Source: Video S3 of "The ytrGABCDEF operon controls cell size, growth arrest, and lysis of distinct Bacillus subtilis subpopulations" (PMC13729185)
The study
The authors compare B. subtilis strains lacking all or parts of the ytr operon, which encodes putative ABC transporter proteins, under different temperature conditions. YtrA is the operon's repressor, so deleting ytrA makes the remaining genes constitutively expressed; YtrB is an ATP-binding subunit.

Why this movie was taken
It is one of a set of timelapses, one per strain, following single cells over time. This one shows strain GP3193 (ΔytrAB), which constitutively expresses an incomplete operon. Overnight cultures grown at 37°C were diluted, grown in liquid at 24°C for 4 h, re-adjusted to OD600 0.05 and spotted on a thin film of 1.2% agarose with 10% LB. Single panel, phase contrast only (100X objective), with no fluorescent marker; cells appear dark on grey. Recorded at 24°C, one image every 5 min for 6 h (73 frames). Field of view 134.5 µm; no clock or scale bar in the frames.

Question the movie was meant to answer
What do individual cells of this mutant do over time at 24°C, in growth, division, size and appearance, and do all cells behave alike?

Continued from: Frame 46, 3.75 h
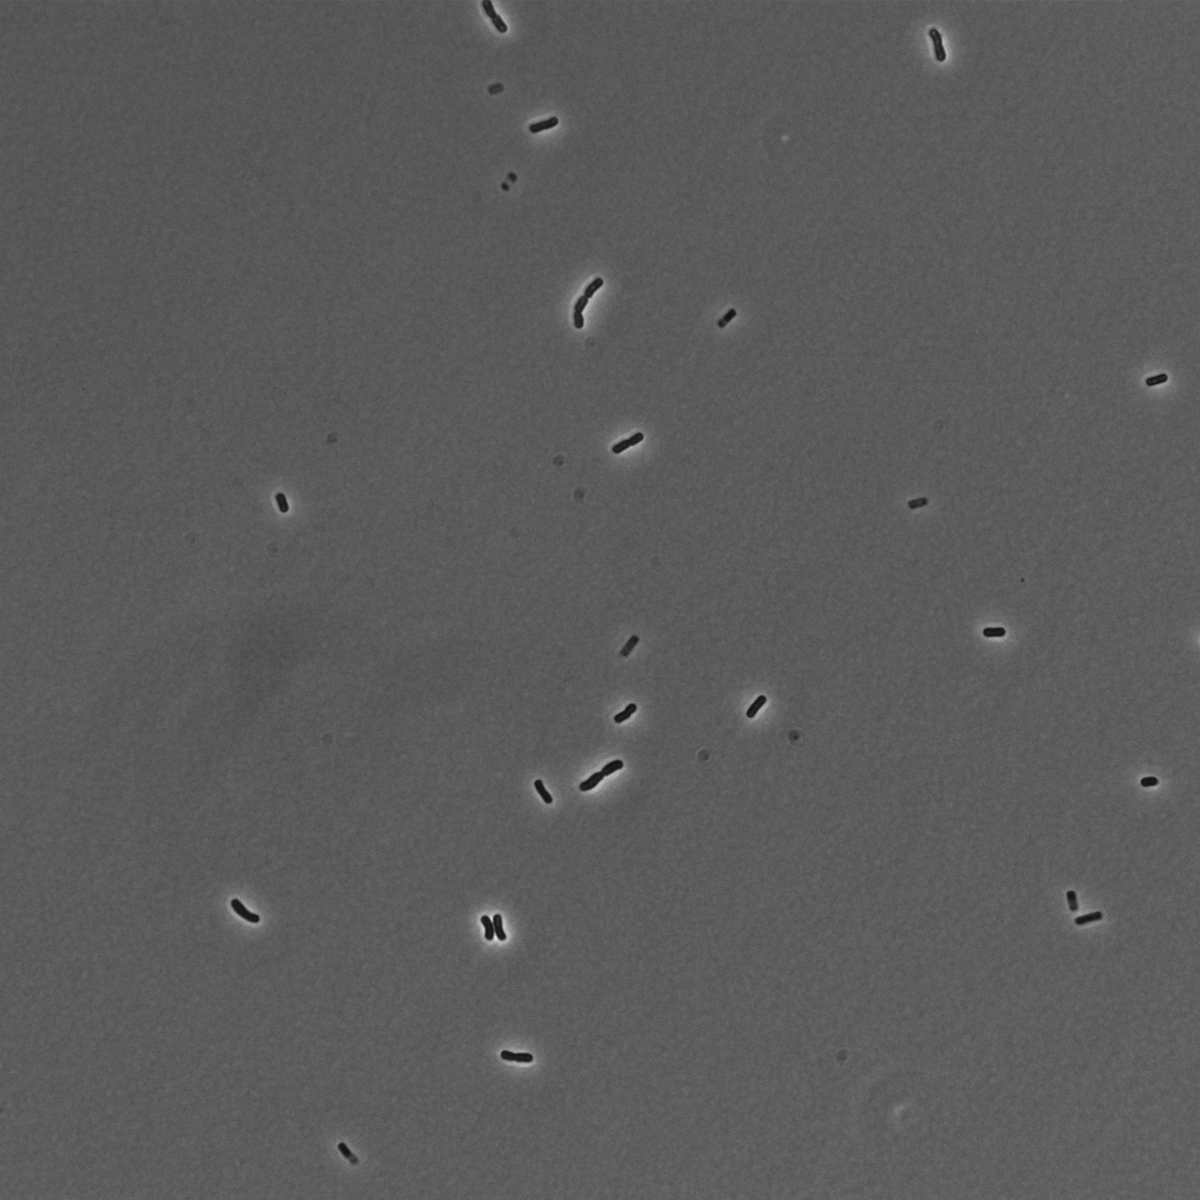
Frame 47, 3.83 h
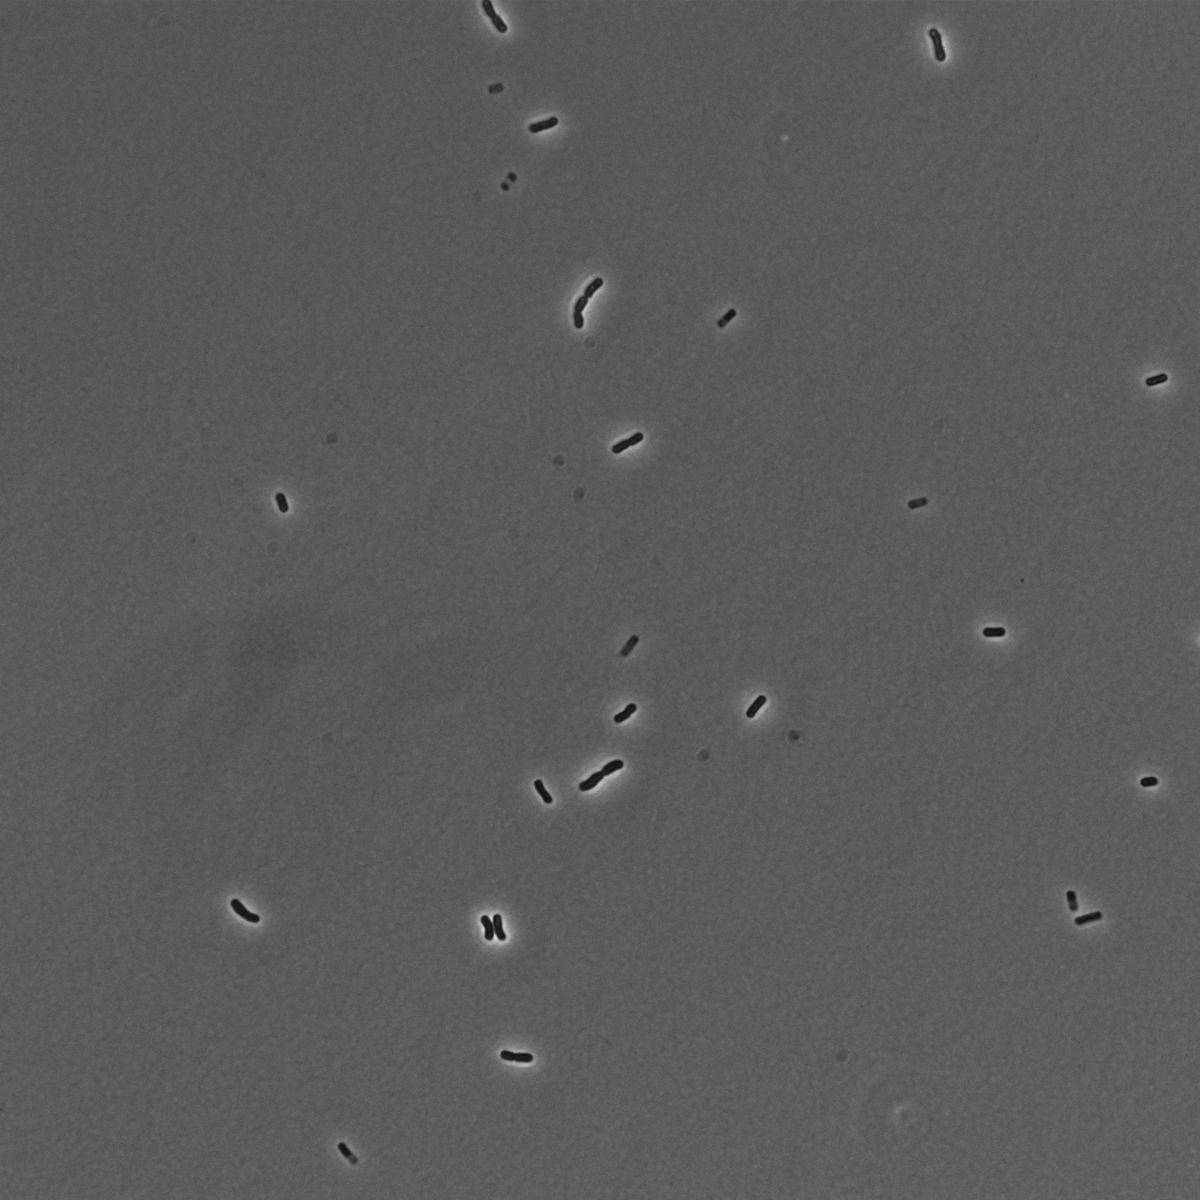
The population does not visibly change over these five minutes, as expected at this pace. Even the growing rod below the centre, doubling in roughly 4.5 h, should add only about 1% to its length, close to what can be measured here. Its halves are still joined, so this interval neither supports nor weakens the view that it is elongating steadily.

The arrested dense rods and the three-cell chain keep their form, and no cell divides, shrinks or loses its contents. The isolated short rod left of centre stays dense and the same length. The lower short pale cell near the top keeps its two dense ends and clearer middle, so its remaining contents are not dispersing quickly. Whatever damaged the pale cells probably acted mostly earlier, though slow leakage would not show in so short a time.

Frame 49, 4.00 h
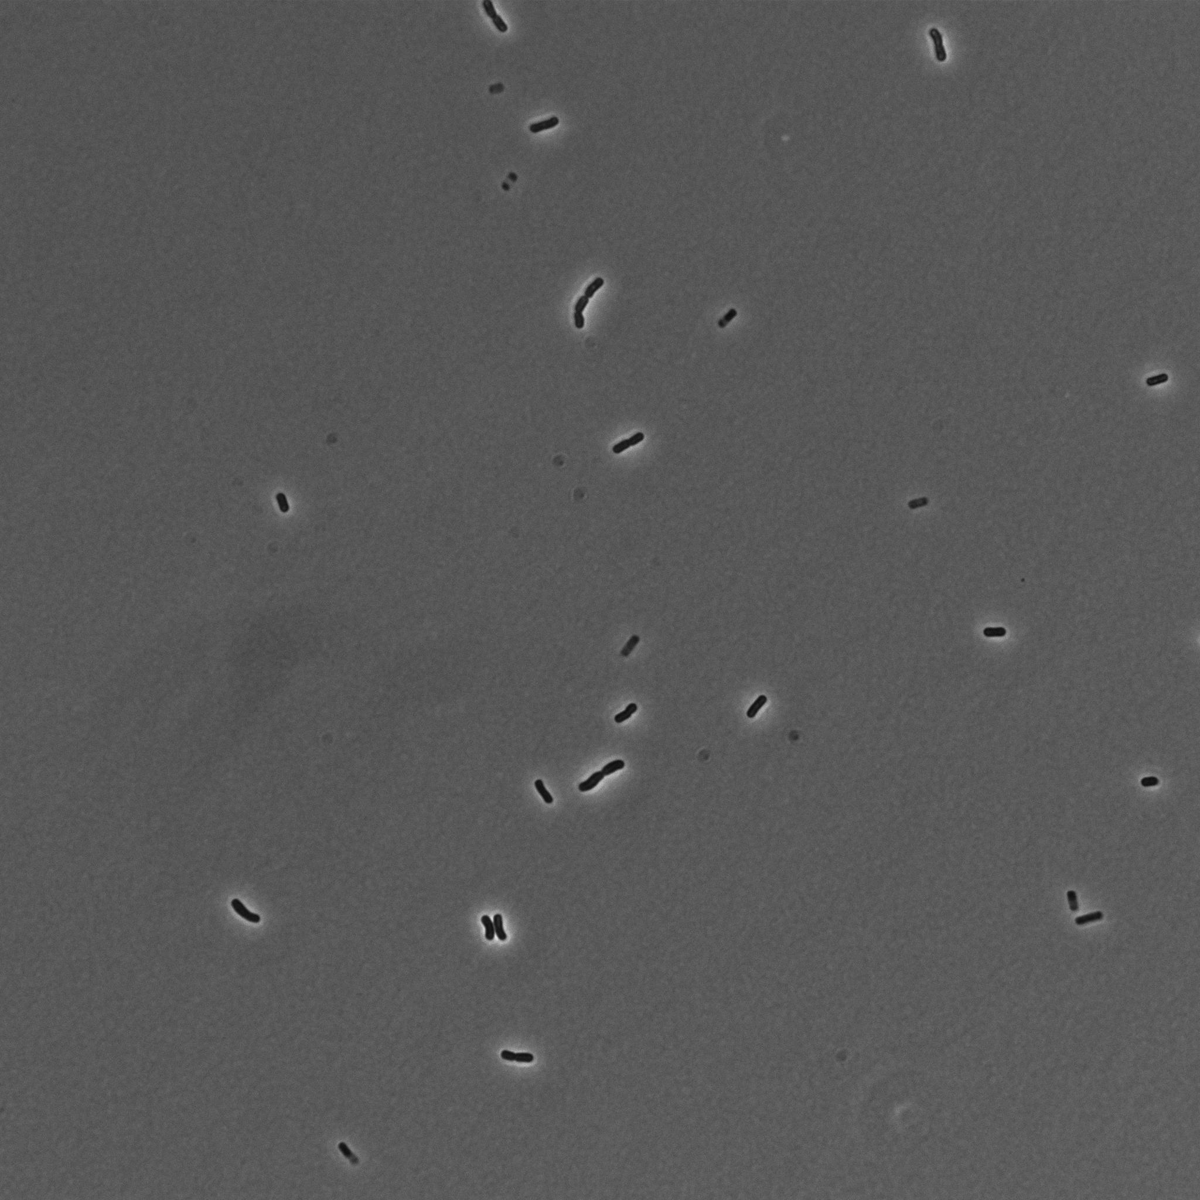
One cell is slowly losing internal order rather than failing suddenly. The short rod to the right of the three-cell chain now clearly shows a paler zone between a larger dense part and a small dense end. The zone fades only a little during these ten minutes, at about the pace of the previous hour, while the outline keeps its length. Its cytoplasm is therefore probably leaking, retracting or being degraded locally inside an intact wall, giving a pattern like the lower short pale cell near the top with its two dense ends. A membrane that fails abruptly would be expected to change the cell within minutes, as in the contractions seen earlier, so a slow process fits better. Focus is a weak explanation, because dense neighbours stay uniform.

The growing rod below the centre stays dense and joined at its notch. Its extension is about the 2–3% expected in ten minutes, near the measurement limit. The other cells neither divide nor clearly change density.

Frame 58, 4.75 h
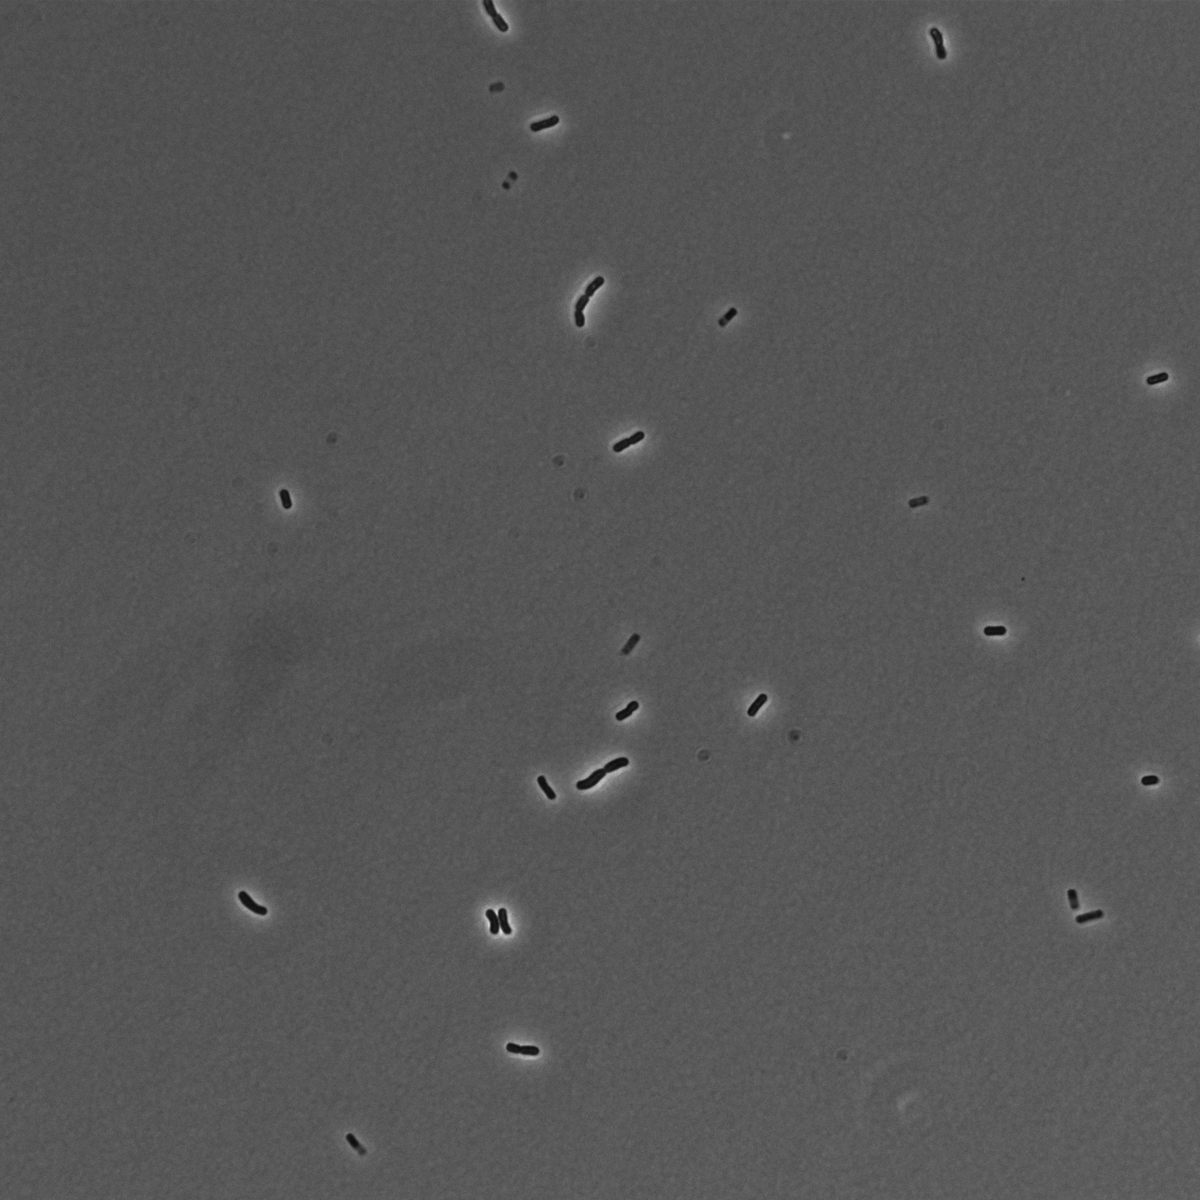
A second compartment of an arrested rod suddenly contracts while the growing cell keeps elongating. Between 4.33 and 4.42 h the lower half of the dense rod near the top right shortens from about 1.8 to 1.5 µm, narrows and becomes darker, and it does not re-expand by 4.75 h. The upper half, which had contracted and refilled at 1.0–1.7 h, is unaffected this time. Each half thus loses turgor on its own, which supports a closed septum between them. Darkening suggests that water left faster than proteins, condensing the cytoplasm.

The constricted rod below the centre lengthens by about 12%, to 6.6 µm, with a doubling time still near 4.4 h. Both halves extend, and the lower one curves more, so each is probably inserting side wall as a nearly complete daughter. They remain joined at the notch. *B. subtilis* has a sessile, chained state in which autolysins that separate daughters are not switched on [PMC13277317], so this need not be a division defect.

The pale zone in the short rod to the right of the chain deepens steadily. Most other dense rods keep their length and none divides. Several lower-left cells shift together late on, which is probably film movement, not motility.

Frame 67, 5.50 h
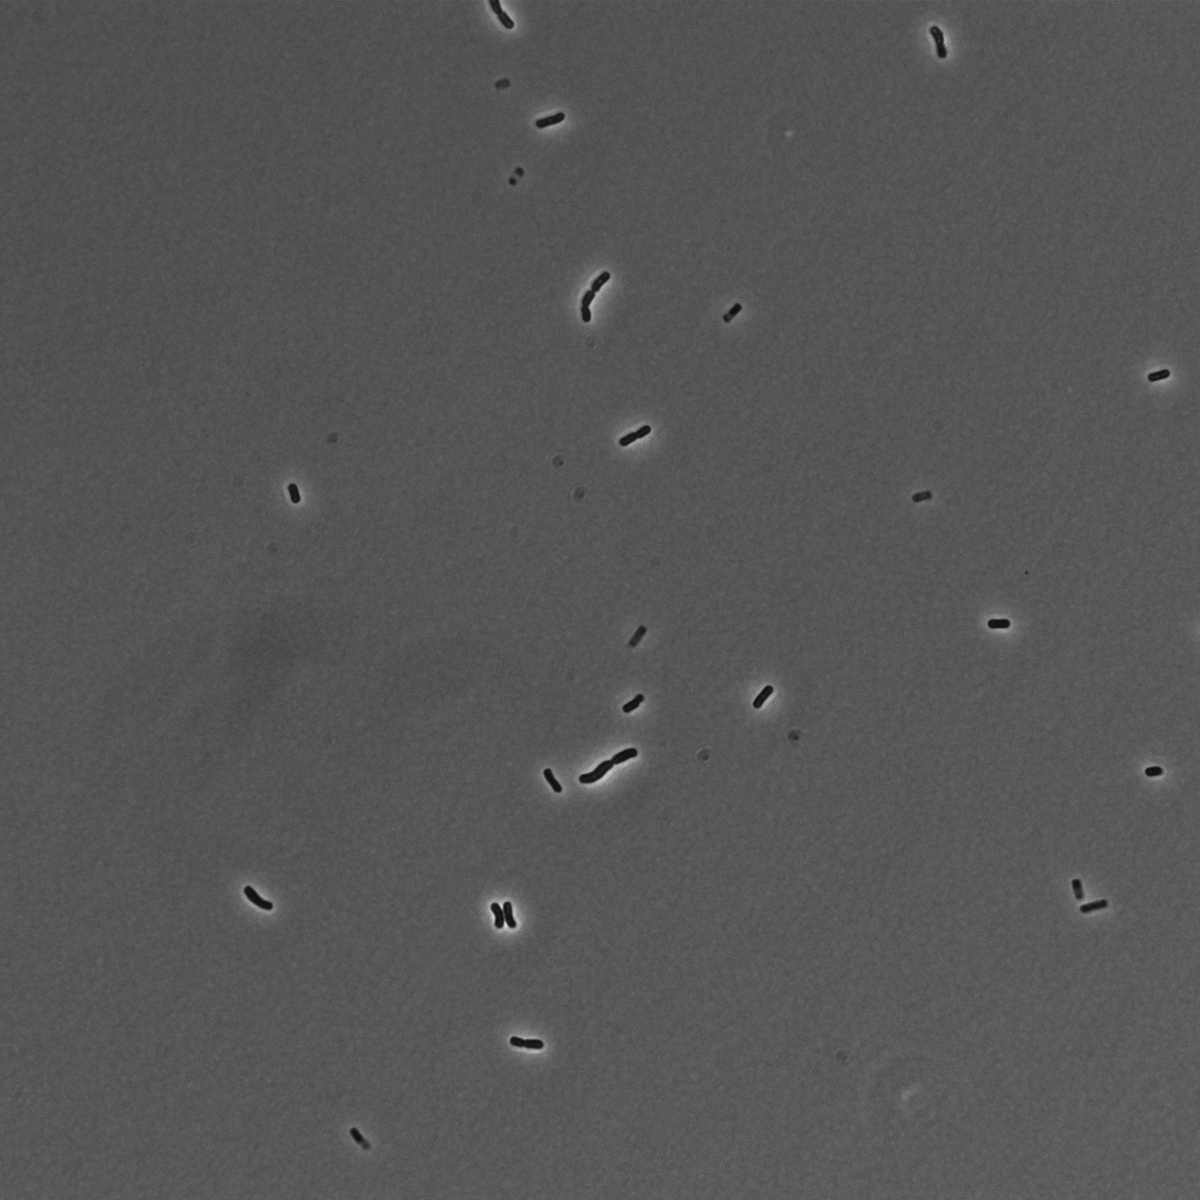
A small cell next to the growing rod suddenly loses volume in one half. The small constricted rod just above it extends very slowly until 5.33 h. By 5.42 h its half facing away from the growing rod has shortened from about 1.3 to 1.0 µm and narrowed from 1.0 to 0.8 µm, while the other half keeps its size. The halo weakens but the contents stay dense, which fits turgor loss through membrane failure in one compartment, and therefore a closed septum between the halves. Focus or tilt would not act on one half within five minutes. Removing turgor shortens *E. coli* walls by roughly a tenth [PMC8418109], so a shrinkage larger than this may include retraction of the cytoplasm from the wall.

The constricted rod below the centre lengthens by about 12%, to just over 7 µm, at a rate that fits doubling in about 4.5 h. Its notch persists and the halves remain attached.

The constricted rod near the bottom and the smaller rod of the pair each gain about 1–2%, so slow growth is not limited to one cell. The three-cell chain does not grow measurably, and the pale cells do not recover. Adjacent cells on the same film have opposite fates, pointing to differences between individual cells.

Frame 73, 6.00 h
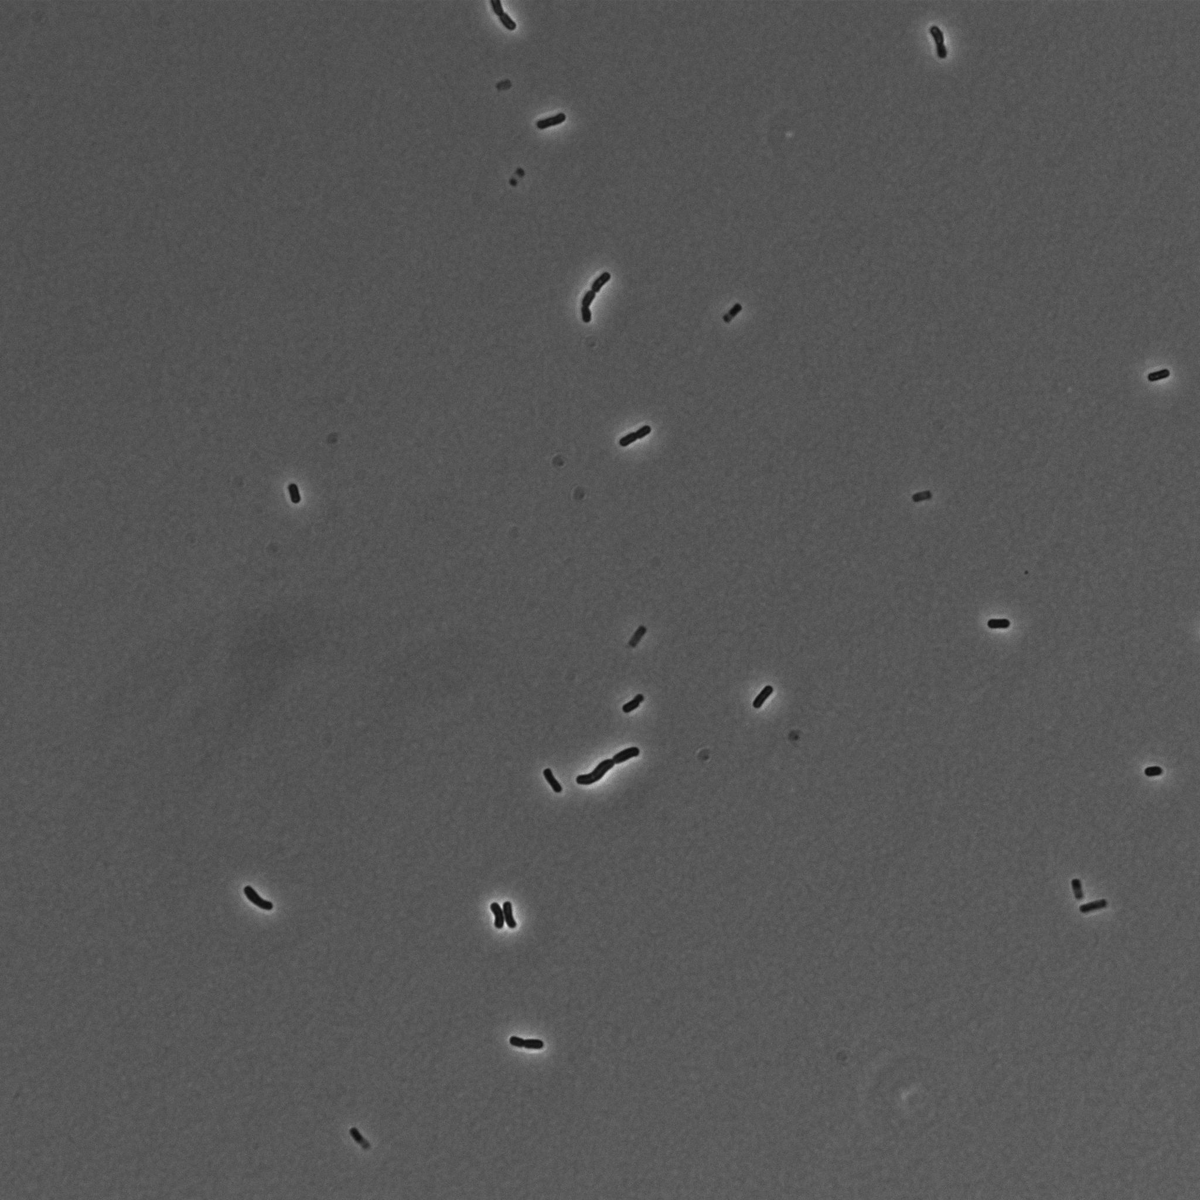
The fast-growing cell extends to the end of the movie while most of the population stays arrested. The constricted rod below the centre lengthens by about 9%, to 8.0 µm. Growth from 5.0 µm at 3 h implies a doubling time of about 4.4 h, with no sign of slowing. Its two halves remain joined at a deep notch, so wall synthesis has run for hours without visible daughter separation. The lower half, now about 4.8 µm, shows a faint lighter band with slight narrowing about 1.8 µm from its free end, which may be a new septum forming.

The small constricted rod above it stays contracted in one half, so its turgor loss was lasting over this time. One of the two touching cells at lower right has faded slowly since about 2 h, probably by leakage. The constricted rod near the bottom has lengthened by about 8% since 2 h, and the smaller rod of the pair by about 7%, so both are growing very slowly.

Over six hours, then, one cell more than doubles, a few creep, most stay dense but static, and some contract or fade. A few contracted compartments refilled, so non-dividing cells are not all dead. This movie alone cannot assign the arrest to the mutation.

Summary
B. subtilis* elongates by inserting wall under turgor, divides at a septum, and separates when shared wall is hydrolysed. In this ΔytrAB strain at 24°C, almost the whole population stays arrested or nearly so. About 25 sparse rods, mostly 2–4 µm long, begin mostly dense, with several constricted or chained and a few already pale.

One constricted rod grows from the start, from 3.5 to 8.0 µm over 6 h, doubling in about 7 h at first and about 4.4 h later. Its notch deepens, yet the halves remain attached at 6.00 h. Two other rods, one near the bottom and the smaller of the pair, lengthen by only 7–8% from about 2 h on.

Other cells contract abruptly, one compartment at a time: the end cell of the three-cell chain (0.75–0.83 h), each half of a rod near the top right (1.00–1.08 and 4.33–4.42 h), the larger rod of the pair (1.08–1.17 h) and half of a small constricted rod (5.33–5.42 h). The first two refill; the other three stay reduced. Elsewhere density is lost slowly, as in the short rod right of the chain. The pale cells never recover. No cell visibly separates into two.

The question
The movie answers this partly. Cells do not behave alike: one elongates steadily, a few creep, most stay dense and static, some contract suddenly and some fade. The strain retains some capacity to grow at 24°C, but visible separation is absent for 6 h. Controls filmed the same way differ sharply: wild-type rods are longer, start growing at once and double in about 1.2 h, and most cells with the whole operon derepressed (ΔytrA) or fully deleted also build colonies. Two other strains with an incomplete, derepressed operon (ΔytrAE and ΔytrABE) are mixed, with short static cells beside cells that found colonies. This links the arrested cells to the incomplete operon, though one field per strain is not proof, and ΔytrA and the full deletion also contain occasional short static cells. In liquid culture ΔytrAB has a prolonged lag at low temperature and weaker septal lipid II labelling [PMC12772383], and its wall is thicker than wild type, about 30 against 21 nm [PMC8060467]. Phase contrast cannot distinguish dormant from dead cells or date septum closure.

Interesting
1. Single compartments lose volume within five minutes, and some refill over about half an hour to three hours. This looks like turgor loss followed by resealing. I am confident of the contractions and recoveries, unsure of the cause. Propidium iodide, a membrane-potential dye and osmotic shocks, with wild type alongside, would test it. Because halves contract separately, these rods probably already have closed septa; a membrane dye would show this.

2. The joined halves of the growing rod extend unequally: between 3.75 and 6.00 h the lower lengthens by about half, the upper by about a quarter. A faint band in the lower half late on may be a new septum. I am fairly sure of the difference, unsure of the band and of the cause. Membrane dye and fluorescent D-amino acids would show septa and wall insertion.

3. Two short cells show dense ends around a clearer middle within an intact outline. In one the pattern is present from the start; in the other the pale zone deepens gradually from about 2.5 h. Slow change favours leakage or degradation over abrupt rupture, but one compartment of a septate cell could also be dying. DNA and membrane stains with cytoplasmic GFP would distinguish these.

